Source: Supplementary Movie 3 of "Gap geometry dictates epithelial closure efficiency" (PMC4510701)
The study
The authors make gaps of defined shape in epithelia, mainly in cultured MDCK cell sheets, and film how they close. They ask how two mechanisms, cell crawling with lamellipodia and contraction of an actomyosin cable along the edge (purse-string), contribute.

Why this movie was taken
It is the in vivo counterpart of the culture work. A non-convex wound, with some edge parts bulging into the gap (called positive curvature) and others curving away (negative), was cut with a pulsed UV laser in the notum epithelium of living Drosophila pupae, about 13 h after puparium formation, at 25 °C. Left panel, labelled Actin: mCherry-Moesin, driven by pnr-GAL4, marks actin. Right panel, labelled Myosin: Spaghetti-squash-GFP marks myosin. The methods describe these as separate fly lines; whether both panels show one animal is not stated. Spinning disk confocal, 60x objective, one image every 5 min. No clock or scale bar is printed. The first frame may precede wounding.

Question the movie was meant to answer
How does the edge of an irregularly shaped wound move in living tissue, and how are actin and myosin distributed along it?

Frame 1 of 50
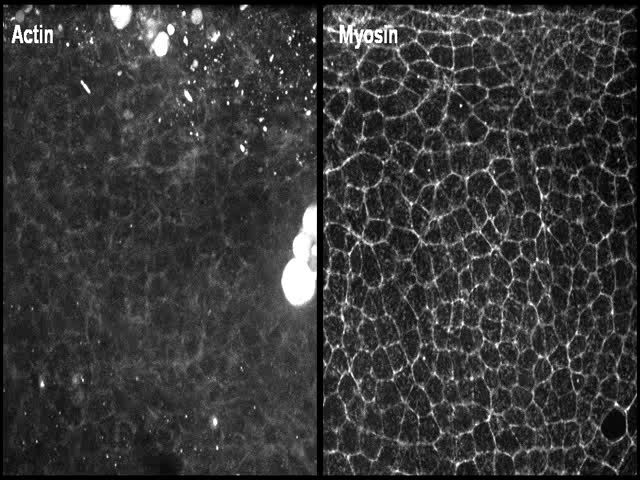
The pupal notum is the epithelium of the fly's back, a single layer of cells joined by apical adherens junctions. Non-muscle myosin II pulls on actin filaments along these junctions, so each cell's tension is balanced by its neighbours', and the sheet stays continuous. A laser wound breaks that balance. In other epithelia, edge cells respond in two ways: they extend actin-rich lamellipodia and crawl, or they assemble an actomyosin cable that tightens like a purse-string. A cable under tension should draw outward-curving stretches of edge into the gap but pull inward-bulging ones back, so an irregular wound can help separate the two mechanisms.

Here the tissue appears unwounded. Spaghetti-squash-GFP outlines a closed mosaic of polygonal cells, with myosin along the junctions, finer speckles across the apical surfaces, and no supracellular cable around a gap. Some junctions and vertices are richer in myosin, which probably reflects uneven tension. One rounded, dark cell near a corner may be rounding up to divide, though a single frame cannot show that. mCherry-Moesin gives only a faint, diffuse meshwork with no organised edge; the intense round bodies could be subepithelial cells or autofluorescent material. This is the baseline against which any redistribution can be judged.

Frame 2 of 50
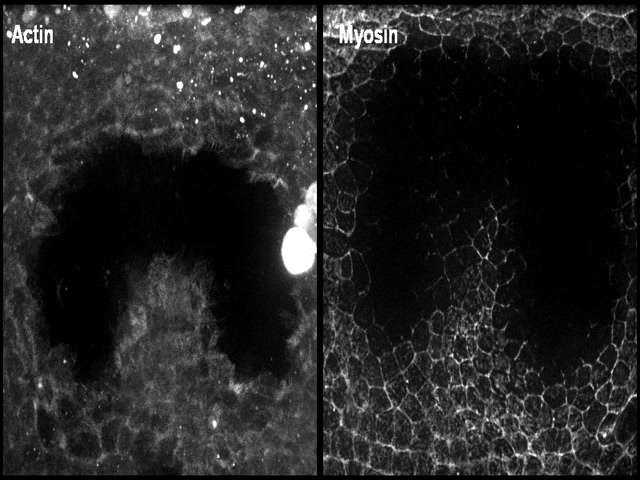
The laser has destroyed a horseshoe of epithelium, leaving a tongue of living cells bulging into the gap (positive curvature) between two bays where the edge curves away. With its tension-bearing neighbours gone, the sheet has probably recoiled and widened the wound, though one interval cannot separate recoil from the cells killed outright.

The edge is not yet organised. Spaghetti-squash-GFP shows severed junctions ending as open stubs and isolated junction fragments inside the gap, with no continuous myosin cable. Many rim cells are dim, perhaps damaged or bleached by the laser, while cells in the tongue's core and farther back keep strong junctional and apical myosin. Those in the core look small and crowded, as if contracted after losing lateral support. mCherry-Moesin shows a ragged margin with fine, hair-like fringes along the tongue and opposite edge; these could be early protrusions or retraction fibres. The two wounds differ in size and in the position of the far edge and tongue, so the panels almost certainly show different wounds, and events in one cannot be timed directly against the other.

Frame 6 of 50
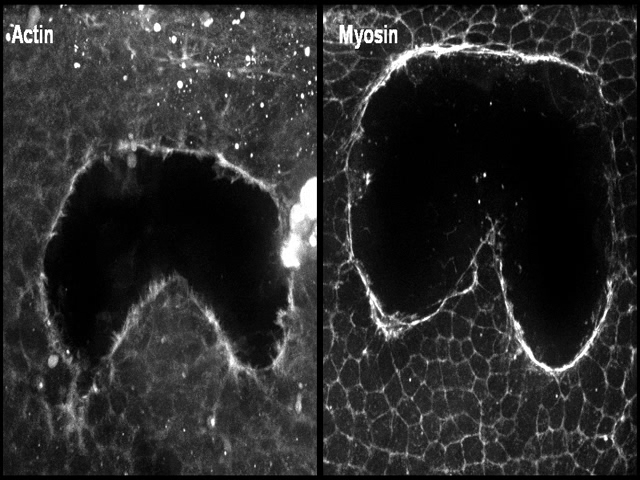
The edge cells have now built the supracellular actomyosin cable that was missing just after wounding. Spaghetti-squash-GFP first intensified as an apical meshwork in the tongue and nearby cells. It then largely cleared there, while edge segments appeared and joined into a nearly continuous cable within about 20 minutes. Wound-induced calcium and Rho signalling probably drove this apical pulse and then edge recruitment, as in other epithelia, though a focus shift could exaggerate the clearing.

Myosin is densest along the far arc and in the bays, where edge curvature is negative, and thinner and more broken at the tongue's tip. The edge is also smoothing and moving inward: the dark gap in the mCherry-Moesin panel has already lost roughly a fifth of its area, while the dim early rim makes the myosin gap harder to measure. The tongue does the opposite. It sharpens, and in the mCherry-Moesin panel its tip drew back slightly, fitting a cable that pulls positive curvature away from the gap, although loss of damaged rim cells may contribute. Fine actin-rich fringes still line the tongue's flanks, so these are more likely protrusions than mere retraction fibres.

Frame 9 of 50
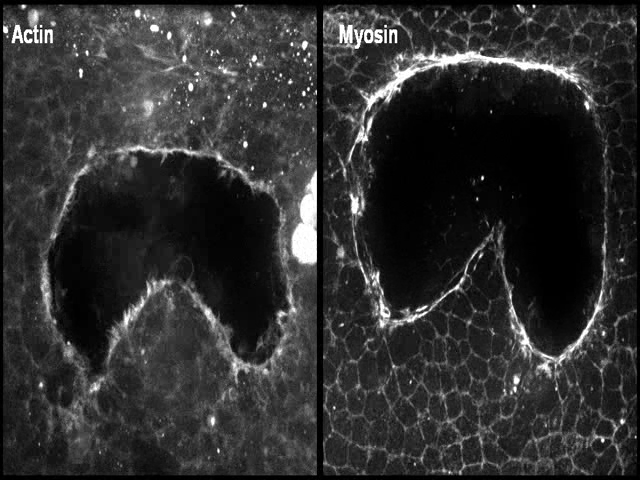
The edge cells are loading more myosin onto the cable, and the gap has begun to close, unevenly. Spaghetti-squash-GFP thickens along the far arc and fills in the flank that was thin and patchy. Both bays and the far arc move into the gap while debris inside it stays put, so this is tissue movement rather than drift. The tongue's tip barely moves in the myosin panel and blunts slightly in the actin panel. Advance at negative curvature with a stalled tip is what cable tension predicts, though tension was not measured.

On the opposite flank, the cable opens beside a damaged-looking patch, then is partly bridged by thin strands and a dense myosin cluster. The neighbouring edge does not spring back, so the cable probably acts as locally anchored segments.

mCherry-Moesin still shows actin-rich protrusions, most prominent on one tongue flank and near the tip. Crawling machinery is therefore probably present there but has not yet produced net advance at the tip.

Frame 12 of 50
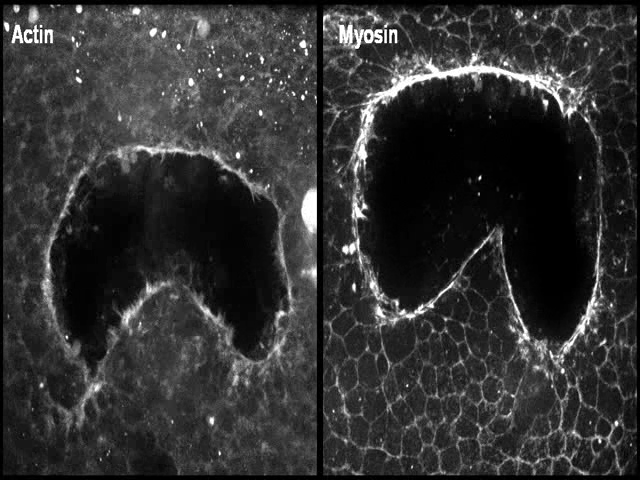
The edge cells are compacting their myosin into a tighter cable, and closure remains lopsided. Along the far arc, Spaghetti-squash-GFP merges from several strands into one dense band that advances steadily into the gap; the narrow bay beside the tongue also moves in slightly and sharpens. On the tongue's broader flank, a bowed, doubled line becomes a single, nearly straight cable, as expected if tension is pulling out slack. The tip loses its ragged fringe but stays level with the debris, so it is still stalled.

At the far arc's corners, myosin-rich strands run back into the tissue. They are probably junctions stretched by the moving edge, and may anchor the cable. The damaged flank fills with strands and clusters, suggesting patchwork repair.

Faint myosin-positive material ahead of the far arc could be deeper protrusions or debris. In the mCherry-Moesin panel, fringes persist along the tongue but the outline barely moves, apart from slight narrowing at one bay's fringed corner. Visible protrusions therefore do not yet mean rapid advance.

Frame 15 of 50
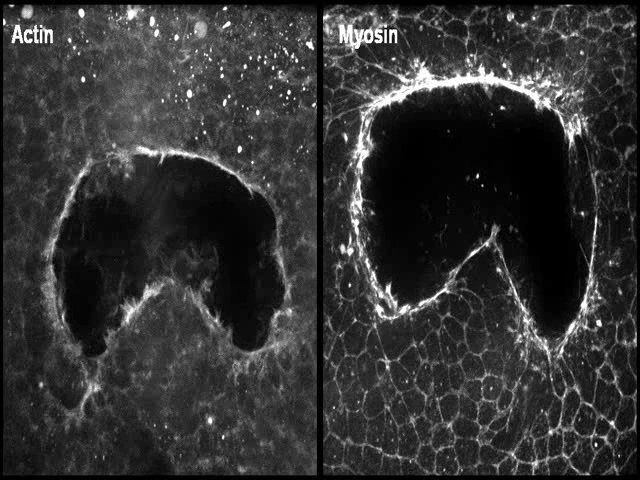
The edge cells now seem to use both mechanisms in different places. Along the far arc, where curvature is negative, the Spaghetti-squash-GFP cable keeps advancing as a dense band, stretching myosin-rich strands back into the sheet at its corners. The narrow bay also shortens, as expected from a contracting cable.

At the tongue's tip, the two cable arms now converge slightly behind the apex, leaving a dim, forked stub level with the stationary debris. Cable tension is probably drawing the cell edge back while the stub stays attached to whatever lies beneath. The broader flank, which had pulled straight, now kinks where junctions meet it, so those junctions may be pulling back on the cable.

mCherry-Moesin shows fine projections lengthening ahead of the tongue, then a faint, irregular veil. These are probably filopodia and thin lamellipodia, although deeper actin coming into focus could contribute. The main tongue margin still has not advanced. One pointed bay becomes rounded and shallower, with an actin-rich seam behind it, suggesting local sealing.

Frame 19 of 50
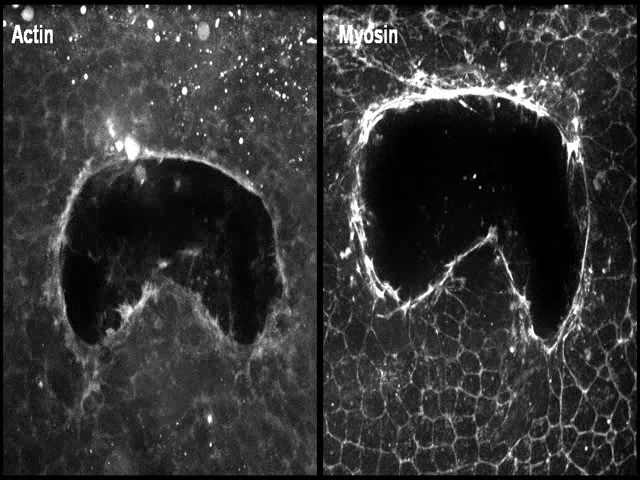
The edge cells keep closing the wound mainly from its concave stretches. The far arc's Spaghetti-squash-GFP cable stays dense and advances toward stationary debris, and both bays shorten. At the broad bay's corner, a myosin-rich line now trails behind the retreating edge, perhaps a seam or stretched junction left as the two sides converge. The tip still does not advance.

The cable along the tongue is becoming unequal. Its broader flank pulls straight, then bends slightly again, so the earlier kink was probably a shifting balance between cable and junction tension. Small myosin-lined loops behind it suggest crowded or narrowed edge cells. The other arm thins and loses clear continuity with the tip stub, so less tension may reach the tip from that side.

mCherry-Moesin shows persistent but changeable protrusions along the tongue, without net tip advance. Bright rounded bodies appear abruptly beside the far arc, possibly fragmenting cells or haemocytes carrying labelled debris; their identity is uncertain.

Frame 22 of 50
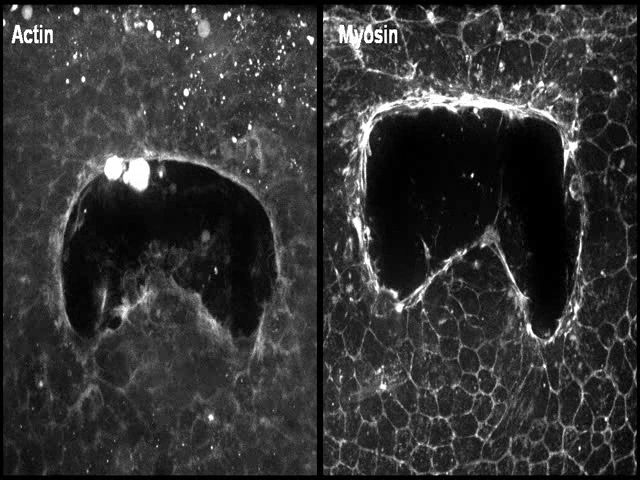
The contracting edge is reshaping the wound as well as shrinking it. Along the far arc, the edge cells carry the Spaghetti-squash-GFP cable farther into the gap and flatten it; parallel strands now separate within the band, so cable segments are probably being remodelled as they shorten. The narrow bay loses its pointed end, and a short myosin-rich bridge rounds it off, consistent with cells converging and reconnecting there.

The tongue's narrower arm regains dense myosin and joins the tip again, so its earlier loss of continuity was temporary. The tip still does not advance, although its stub spreads into a small web and sends a faint strand ahead. On the broader flank, a myosin-positive spike extends into the gap.

mCherry-Moesin shows a lacy network ahead of the tongue and a persistent spike beside its flank, strengthening the case for protrusion without net crawling. The bright bodies at the far arc grow and change position between frames, which favours motile haemocytes carrying labelled debris, but does not prove it.

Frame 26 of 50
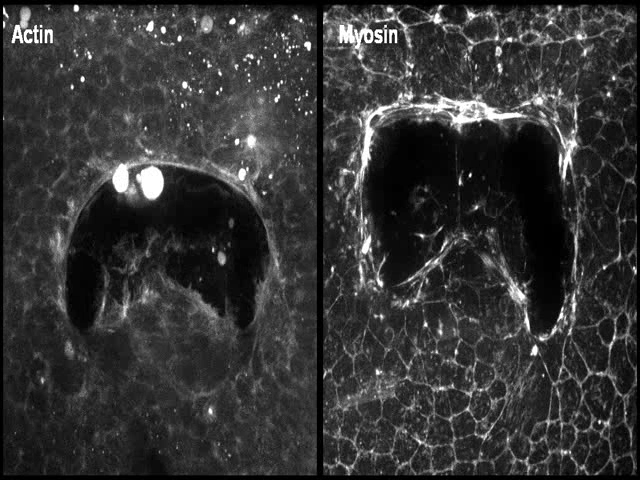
The edge cells are now dismantling the tight cable around the tongue while their protrusive material spreads ahead of it. In the myosin panel, the compact knot at the apex breaks into a loose web. The cable arms then separate, and a blunter, frayed arch forms slightly behind the old tip. On the broader flank, the cable splits into strands and loses clear continuity at the bay's corner, yet the flank does not spring open. Local junctions or basal adhesions probably hold it. The far arc still advances, and its myosin gathers into a central mesh, perhaps where edge cells are crowding together.

The myosin-positive spike branches, then appears as a star-shaped body ahead of the flank. This is probably a protrusion that spread or detached, though a migratory cell is possible. mCherry-Moesin shows a fibrous veil widening ahead of the tongue and along one flank, bordering a shrinking dark bay. This is the strongest sign so far of lamellipodial spreading, but the myosin cable itself has not followed it forward.

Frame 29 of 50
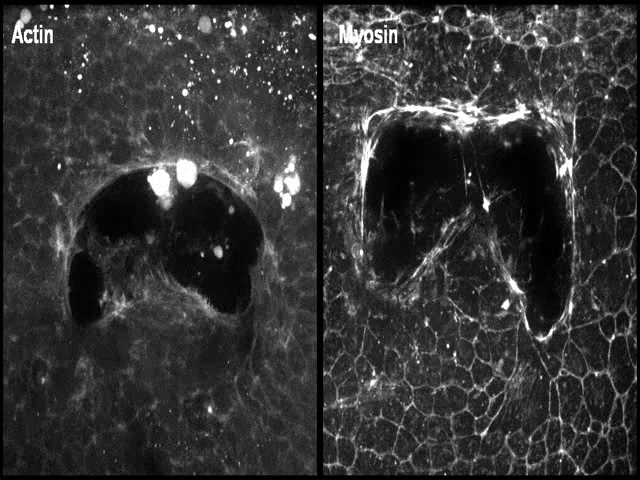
The tongue is now moving into the gap, but the two panels show different parts of that advance. In the mCherry-Moesin panel, the sparse veil ahead of the tongue fills into a denser fibrous sheet, with actin bundles fanning forward, while the bright margin behind it stays where it was. The sheet reaches the neighbouring wound edge and pinches one bay off as a separate pocket. This fits lamellipodia spreading and meeting, although contact in projection does not prove a sealed junction. The other bay grows shallower and rounder.

In the myosin panel, the cable around the tongue first breaks at its apex. The broader flank's arm then extends forward as loose parallel strands, and both arms converge well ahead of the old arch. This is the first clear tip advance, and it follows loosening of the cable. Reduced contractile resistance may therefore let crawling carry positive curvature forward, but no protrusion marker is shown in this wound, so the crawling part is inferred from the other panel. Fine threads between tip and far arc might be tethers, but could be debris.

The far arc slows despite dense Spaghetti-squash-GFP, so the lead has shifted to the tongue.

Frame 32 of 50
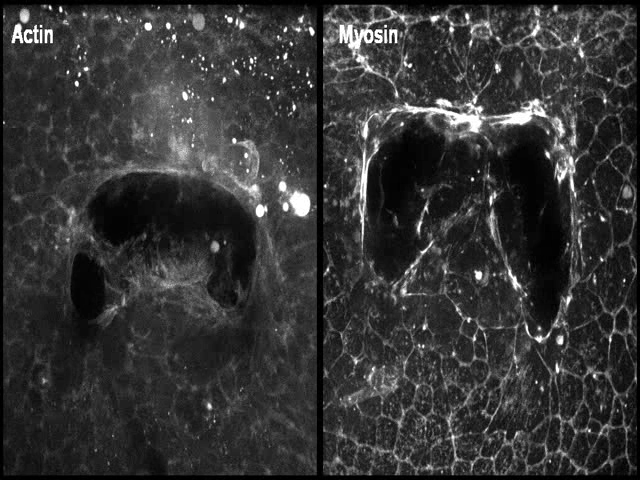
The tongue's edge cells now protrude along nearly their whole front, strengthening the case that crawling drives closure at positive curvature. In the mCherry-Moesin panel, sparse hair-like bundles along the formerly bare flank lengthen, then merge into a broad, brush-like sheet, probably a lamellipodium stiffened by actin bundles. It nearly reaches the stationary debris and starts to enclose the second bay. The first pocket does not shrink, so pinching off a bay does not by itself close it quickly. The actin-rich line behind the sheet flattens from an arch, as if the margin's middle were no longer bulging.

In the myosin panel, the knot at the apex disperses, leaving two arms without a continuous cap, and the broader flank's forward strands fade. Long junctions outline large cells inside the tongue, suggesting they are spreading, being stretched or fusing. The far arc stays rich in Spaghetti-squash-GFP but barely advances; faint material beneath its centre may be protrusions approaching the tongue.

The bright actin-panel bodies leave the far arc within minutes. This fits mobile cells beneath the epithelium, such as haemocytes, or fat body cells, which swim to wounds in fly pupae [PMC12148041]; passive drift in the haemolymph would look similar.

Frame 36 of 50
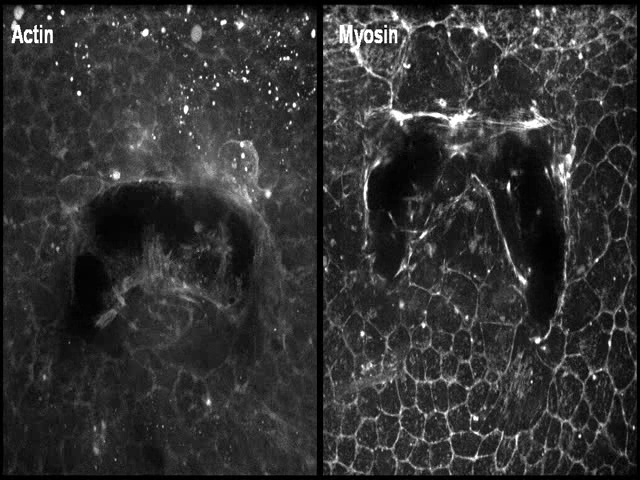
The wound is now closing from both sides, with protrusions probing the space between tongue and far arc. In the myosin panel, the tongue's tip moves further into the gap and its loose arms meet again at a pointed apex, so the cable can reform after the tip has advanced. Myosin-positive material beneath the far arc extends toward the tip and gathers into a star-shaped cluster, probably protrusions from the opposing cells. A dark space still separates them. The far arc's dense Spaghetti-squash-GFP band stays behind this new front and breaks up. Its continuity around the broad bay's corner is lost, and its middle thins into parallel strands while the dense ends move slightly apart. This looks more like a cable being drawn out or dismantled than one shortening as a single contractile segment. The broad bay shrinks, and a thin strand now crosses its lower part.

In the mCherry-Moesin panel, the broad brush breaks into a central fan of bundles and a lacy sheet that largely fills the second bay, favouring spreading over cable contraction there. The first pocket persists. Curved actin fibres appear inside the tongue, perhaps stress fibres or margins of stretched cells.

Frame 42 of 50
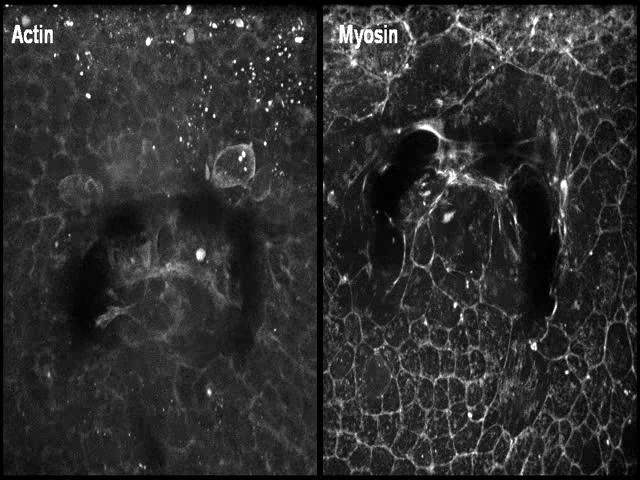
The tongue's edge cells now appear to bridge the gap to the far arc, splitting the wound into two side pockets. In the myosin panel, the star-shaped cluster from the far arc meets the tip within about 10 minutes, and the contact thickens into a Spaghetti-squash-GFP-rich web. This fits opposing protrusions meeting and then contracting, although projection cannot prove a sealed junction.

The tongue's pointed apex broadens into a myosin-rich cap joined to that web, while its narrower arm bows outward and frays. Cells behind the cap become clearly outlined; the leading one covers roughly seven to eight times the area of a typical unwounded cell. Such size suggests cell fusion, which forms giant syncytia around wounds in this tissue [PMC13597085], though spreading could contribute. The far arc loses its continuous cable: myosin fades beside the narrow bay but stays dense where the edge hooks around the broad bay, as if tension were now organised around a pocket. A thin myosin arch also begins to close off the narrow bay's mouth.

mCherry-Moesin shows the protrusive sheet filling more of the gap, with the actin-rich margin behind it advancing slightly; blurring limits this reading. A rounded cell with an actin cortex and bright inclusions persists near the far arc. It stays in place, unlike the earlier moving bodies, so it says little about them; it may be a loosened epithelial cell or a fat body cell.

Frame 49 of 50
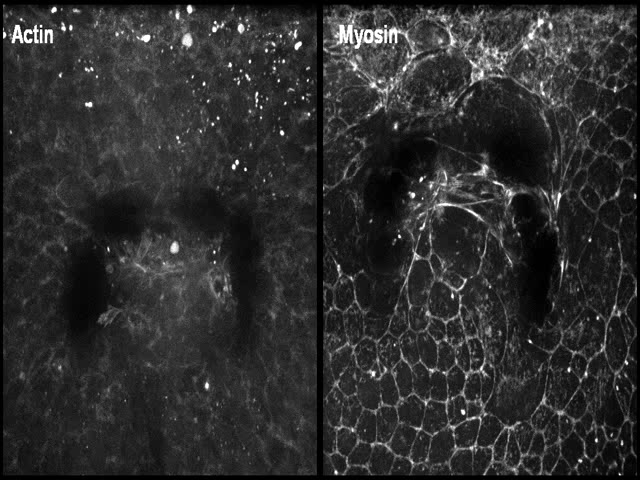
The wound remains open near the end of the movie, and its edge cells are reorganising tension around pockets that have stopped shrinking: the dark area has not fallen in either panel over the last 35 minutes, although blurring makes its limits uncertain. The myosin cap across the tongue first tightens into a dense band, then separates into a curved cable around the leading tongue cell and a fibrous mesh ahead. The true front therefore probably lies beyond the bright cap. At the narrow bay, Spaghetti-squash-GFP strands thicken across the mouth and join tongue to flank, and a thin thread appears across the pocket below them. The bay's floor meanwhile loses its cable, which breaks away and leaves a dim boundary, so this pocket is not yet a complete purse-string.

At the broad bay, the far arc's dense hook thins within about 20 minutes to a strand ending in a knot near the mesh, as if drawn out or unloaded. Behind it, a large, weakly labelled area rounds into a dome, probably a spreading cell or one of the fused cells known from wounds in this tissue [PMC13597085].

In the mCherry-Moesin panel, the arched margin flattens and fades, and a faint bridge reaches the far side between dark pockets. The round cell's actin cortex vanishes within one interval while its bright inclusions stay in place, so it probably burst or lost its cortex instead of moving away, though a focus change is possible.

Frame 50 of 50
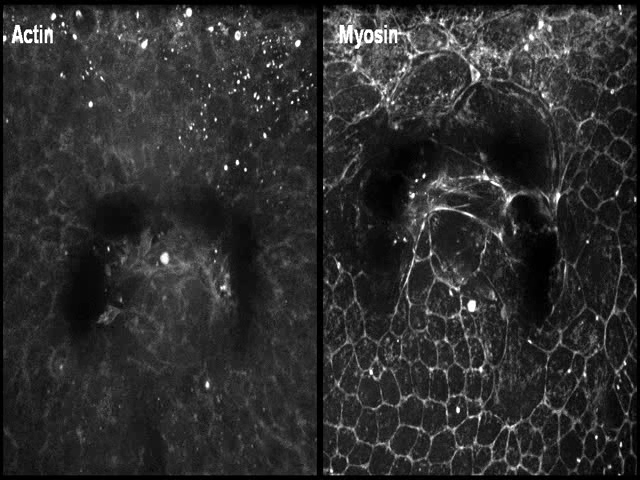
The edge cells keep consolidating the bridge, but the wound is still open when the movie ends, about four hours after wounding. Over this last interval the knot at the front of the Spaghetti-squash-GFP mesh flattens into a more continuous band, joined to the strands closing the narrow bay's mouth. Myosin is therefore organising along a new front, while the older cable around the leading tongue cell persists behind it. The thin strand left from the far arc's hook fades further, which favours unloading or disassembly. The thread across the narrow pocket persists as a beaded line, so it is probably a real bridge and not a passing speck.

mCherry-Moesin still shows a fibrous sheet ahead of the tongue and dark pockets that barely change.

Overall, in the myosin panel the cable-rich concave stretches advanced first, and the tongue advanced later as its cable loosened. In the mCherry-Moesin panel, protrusive sheets spread ahead of the tongue while its margin moved forward only a little. Together this supports curvature-dependent use of purse-string and crawling, but tension was not measured and the panels almost certainly show different animals, so the sequence between protrusion and cable loosening is inferred.

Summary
The pupal notum is a continuous sheet whose junctional actomyosin tension is balanced between neighbours (0 min). The laser breaks that balance, leaving a tongue of cells between two bays by 5 min. By 25 min the edge cells have built a nearly continuous myosin cable. From 25 to 105 min, in the myosin panel, it thickens and compacts while the far arc advances by about two cell diameters and the bays move in, but the tongue's tip does not advance. In the actin panel the far arc moves much less, and the tongue's tip first slips back, then stalls despite fine protrusions.

A protrusive veil appears ahead of the tongue in the actin panel at about 70 min and fills into a sheet by 140–155 min, while the actin-rich margin behind it advances only slightly. In the myosin panel the cable at the apex loosens around 120–125 min, the arch slips back, and the tip advances clearly from about 135–140 min. By 175 min the two arms have met again at a new apex, while the far arc's cable breaks up behind an advancing front. Myosin-rich material from both sides then meets, and by 205–245 min an apparent bridge separates side pockets. The dark area stops falling at about 200 min, and the wound remains open at the end, about four hours after wounding.

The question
The movie answers this partly. Edge movement depends on place and time: in the myosin panel, negatively curved stretches advance first beneath dense myosin (frames 6–22), while the positively curved tongue stalls, then advances after its cable loosens (frames 26–36). Myosin is densest along the far arc and in the bays, although the tongue's flanks carry cable too. Actin lines the edge and also forms fringes and sheets, most prominently ahead of the tongue. This fits purse-string contraction at negative curvature and crawling at positive curvature. However, neither tension nor traction was measured, late blurring hides the true front, and the panels almost certainly show different wounds, so protrusion and cable loosening cannot be ordered against each other.

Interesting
1. The apical cable loosens just before the tongue advances, then re-forms (frames 24–36). Local release of tension may permit crawling. The order is clear in the myosin panel, the causality is not. In the same study's MDCK cultures, cutting the cable on both flanks of a tongue was followed by clear tip advance within about 25 minutes (Supplementary Movie 7). The same cut in the notum, with actin and myosin imaged together in one animal, would test it here.

2. Very large cells appear late, behind the far arc and at the tongue's front, where the leading cell covers about seven to eight times the area of a typical unwounded cell. Giant syncytia form around wounds in this tissue and outpace single cells to the leading edge [PMC13597085], so fusion is likely, though not shown by these markers. It would be worth asking whether the tongue's late advance depends on them: track membrane and nuclear markers, or reduce fusion with Atg1 knockdown and measure the tip.

3. Parallel myosin fibres appear within cells behind the narrow bay (frames 22 and 36) but not before wounding. They may be stress fibres, perhaps basal, that transmit traction or resist stretching. I am moderately sure they are fibres and unsure of their depth. Image z-stacks with integrin or talin markers, then sever the fibres and measure recoil and bay closure.

